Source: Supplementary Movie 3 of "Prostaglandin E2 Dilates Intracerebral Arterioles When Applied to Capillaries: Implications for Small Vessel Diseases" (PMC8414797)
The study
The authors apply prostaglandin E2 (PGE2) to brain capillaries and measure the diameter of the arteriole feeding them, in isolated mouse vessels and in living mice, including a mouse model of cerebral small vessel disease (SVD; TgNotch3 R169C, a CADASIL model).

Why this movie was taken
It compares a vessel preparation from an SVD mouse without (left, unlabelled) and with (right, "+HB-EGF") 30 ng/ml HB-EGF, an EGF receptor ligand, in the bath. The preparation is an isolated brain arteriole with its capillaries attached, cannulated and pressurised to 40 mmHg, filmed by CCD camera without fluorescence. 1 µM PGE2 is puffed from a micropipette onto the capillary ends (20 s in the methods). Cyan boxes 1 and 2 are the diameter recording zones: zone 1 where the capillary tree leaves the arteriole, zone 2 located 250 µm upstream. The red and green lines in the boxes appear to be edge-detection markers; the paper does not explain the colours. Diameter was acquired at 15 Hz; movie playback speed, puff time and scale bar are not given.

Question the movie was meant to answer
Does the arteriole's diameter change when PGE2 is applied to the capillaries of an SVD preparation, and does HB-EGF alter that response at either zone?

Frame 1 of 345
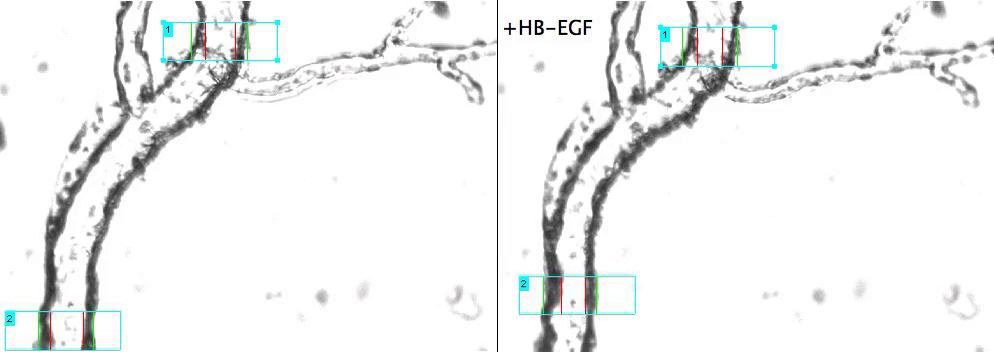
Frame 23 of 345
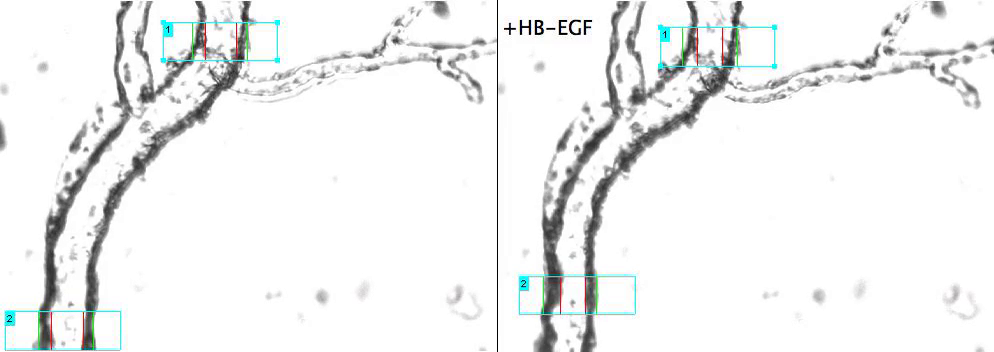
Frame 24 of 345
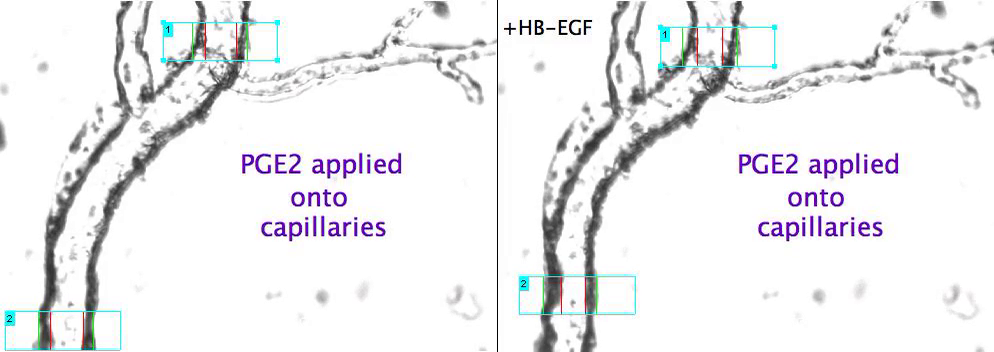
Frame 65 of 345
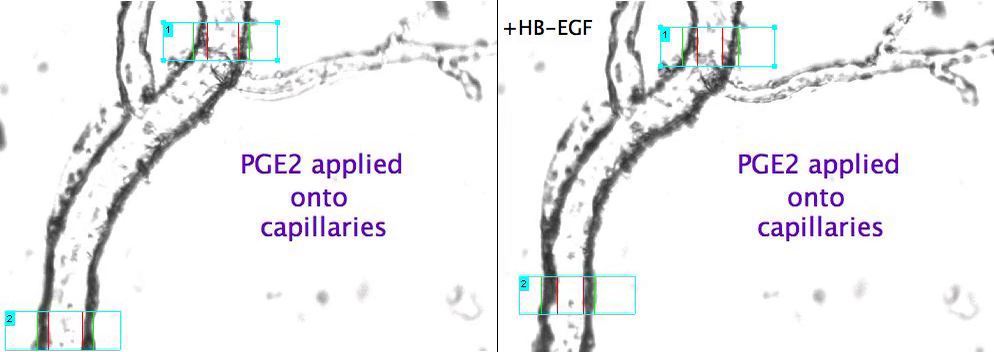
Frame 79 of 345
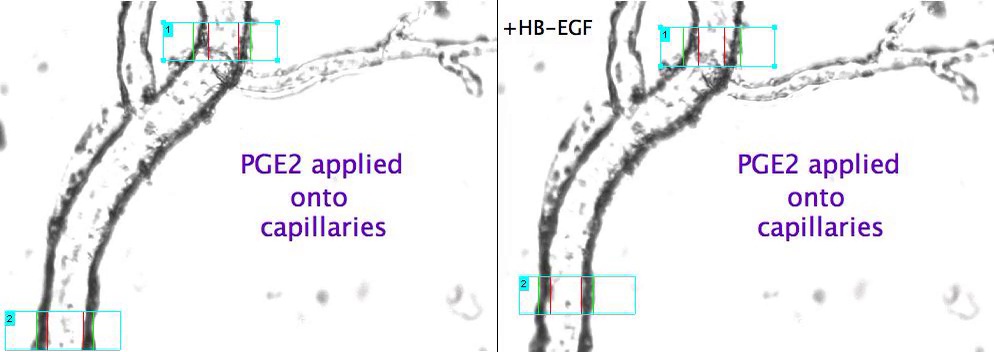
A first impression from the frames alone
The convex wall looks like two layers, with a pale speckled gap that closes during dilation and reopens on recovery. Seen: at baseline the outer side of the bend has a dark inner band and a fainter, speckled outer band, with a pale strip holding roundish dark spots between them (frames 1-65). As the arteriole dilates, the inner band moves outward, the strip narrows and many spots merge into the wall (frames 89-172). The strip and similar spots return during recovery (frames 299-345). Much of the very large lumen gain at the bend therefore comes from the inner band crossing this strip, while the outer boundary moves little. Inference: the strip could be bulging contracted muscle cells that flatten on relaxation, a matrix- or fluid-rich layer in the diseased wall, obliquely viewed tube wall, or the base of the side branch lying against the parent vessel. These readings give different meanings to the apparent 40-70% dilation at the bend. The notes explained this site only as patchy tone or tilt.

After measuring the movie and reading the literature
Loose outer layer closes on a dilating arteriole
On the outside of one vessel's bend, a thin cell-studded layer stands off the muscular wall; the gap narrows by a third to a half when the vessel widens and reopens as it recovers, with or without HB-EGF, though widening and sideways shift of the bend cannot be separated as the cause.

What could not be tested comes first. There are no tissue labels, no focus series and no healthy vessel with the same bend and branch, so the identity of the outer layer and any link to disease are inference or unknown. One test that could be run went against the simplest story: at equal lumen width the gap is narrower during recovery than during widening in 6 of 6 comparisons.

The observation itself is largely right. In one vessel filmed twice, a faint line studded with separate bodies leaves the muscular wall on the outer side of the bend and runs past the crotch of a side branch. On the main measuring lines the gap goes from 15.8 to 8.2 and back to 13.3 px with HB-EGF, and from 14.4 to 9.2 to 13.2 px without. Along the bend it narrows on 8 of 9 lines with HB-EGF and 6 of 9 without; nearest the branch it does not.

The described motion needs correcting. In the camera frame the inner band stays nearly still at the mid-bend line with HB-EGF, while the concave wall moves away by 13.6 px and the outer layer comes inward by 10.4 px. Bath debris hardly moves. Relative to the vessel, the muscular tube expands inside an outline whose width changes by only 4-5% there. Tracked bodies stay distinct.

I read this as a partly detached adventitial or pial layer, tethered near the branch. Its gap could close because dilation takes up slack, because the bend shifts against the tether, or both: lumen and shift correlate at -0.95 and -0.97, and the left run favours shift. Large rotation is unlikely, since four lumen-surface spots roughly keep their place. Muscle bulging fits the thinning band but not the separate line. Wall-area arithmetic does not decide, and slightly favours the outer line as wall edge.

The bend's dilation is still a real lumen gain: zone 2, with no visible gap, gains about 47% with HB-EGF. Video 1, a straight vessel not labelled as diseased, has no continuous outer layer, and an attached body there rides with the wall; it is not a matched control.

All six figures were opened; none shows this layer, and the text passages read mention only luminal diameter. Partly detached epipial layers and branch tethering are known from mouse histology, and perivascular space shrinking with dilation is known in vivo. What remains new is one live example, without consequence for the paper's conclusion.

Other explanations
1. Tethered bending or straightening (30-40% as the larger contributor; overlaps with the main reading): bend shifts sideways while the crotch moves <=1 px; shift predicts gap as well as lumen does, better in L.
2. Tilt or rotation through focus as main cause (about 10%): foreshortening alone would need about 60 degrees (inference); 4 lumen-surface spots move in fractional position by -0.13, +0.01 (R), +0.06, +0.02 (L), frames 10-149. Up to moderate rotation and changed focal plane are possible; more lumen spots are visible at peak.
3. Bulging muscle cells flattening (about 7%): fits thinning of the inner band, not a separate line running past the crotch.
4. Stump or base of another vessel on the wall (about 8%): oblong body and open upper end allow it; no second lumen is seen.
5. CADASIL matrix- or fluid-rich layer (about 5%): untestable here.

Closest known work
Nearest, opened in passages: PMC9259669: in mouse brain, epipial cells loosen and partly detach from leptomeningeal arteries, forming epipial spaces and shaggy adventitia; pial tissue tethers arterioles, and asymmetric branches tether them to one side. Same: partly detached, one-sided layer near a branch. Differs: histology and tracer; no movement of that space during dilation in the passages read.
PMC9941497, opened in passages: perivascular space shrinks when penetrating arterioles dilate in sleeping mice and enlarges on awakening. Same: gap opposite to lumen. Differs: in vivo, outer boundary is astrocyte endfeet.
PMC10704358, opened in passages: suggests perivascular fibroblasts may confine dilation; untested.
PMC9225307, opened in passages: CaPA method; no sheath in passages returned.
LEFT AS NEW: only a live view of one such layer on one isolated pressurised arteriole, with widths.

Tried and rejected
Gap as a function of lumen alone: rejected by matched-lumen comparison, 6 of 6 narrower on recovery, and by collinearity with sideways shift. Equal slopes with and without HB-EGF (-0.57, -0.59) are therefore not evidence about mechanism. Wall-area conservation: does not discriminate. Six-frame lag of gap behind lumen (r 0.75, 0.73): fixed lines, shift and unknown movie time make it uninterpretable. Automatic closing-point height: jumped to unrelated edges, discarded. HB-EGF effect on the layer: not claimed. Literature searches for CADASIL adventitia and for sheath motion in isolated arterioles gave no direct match.

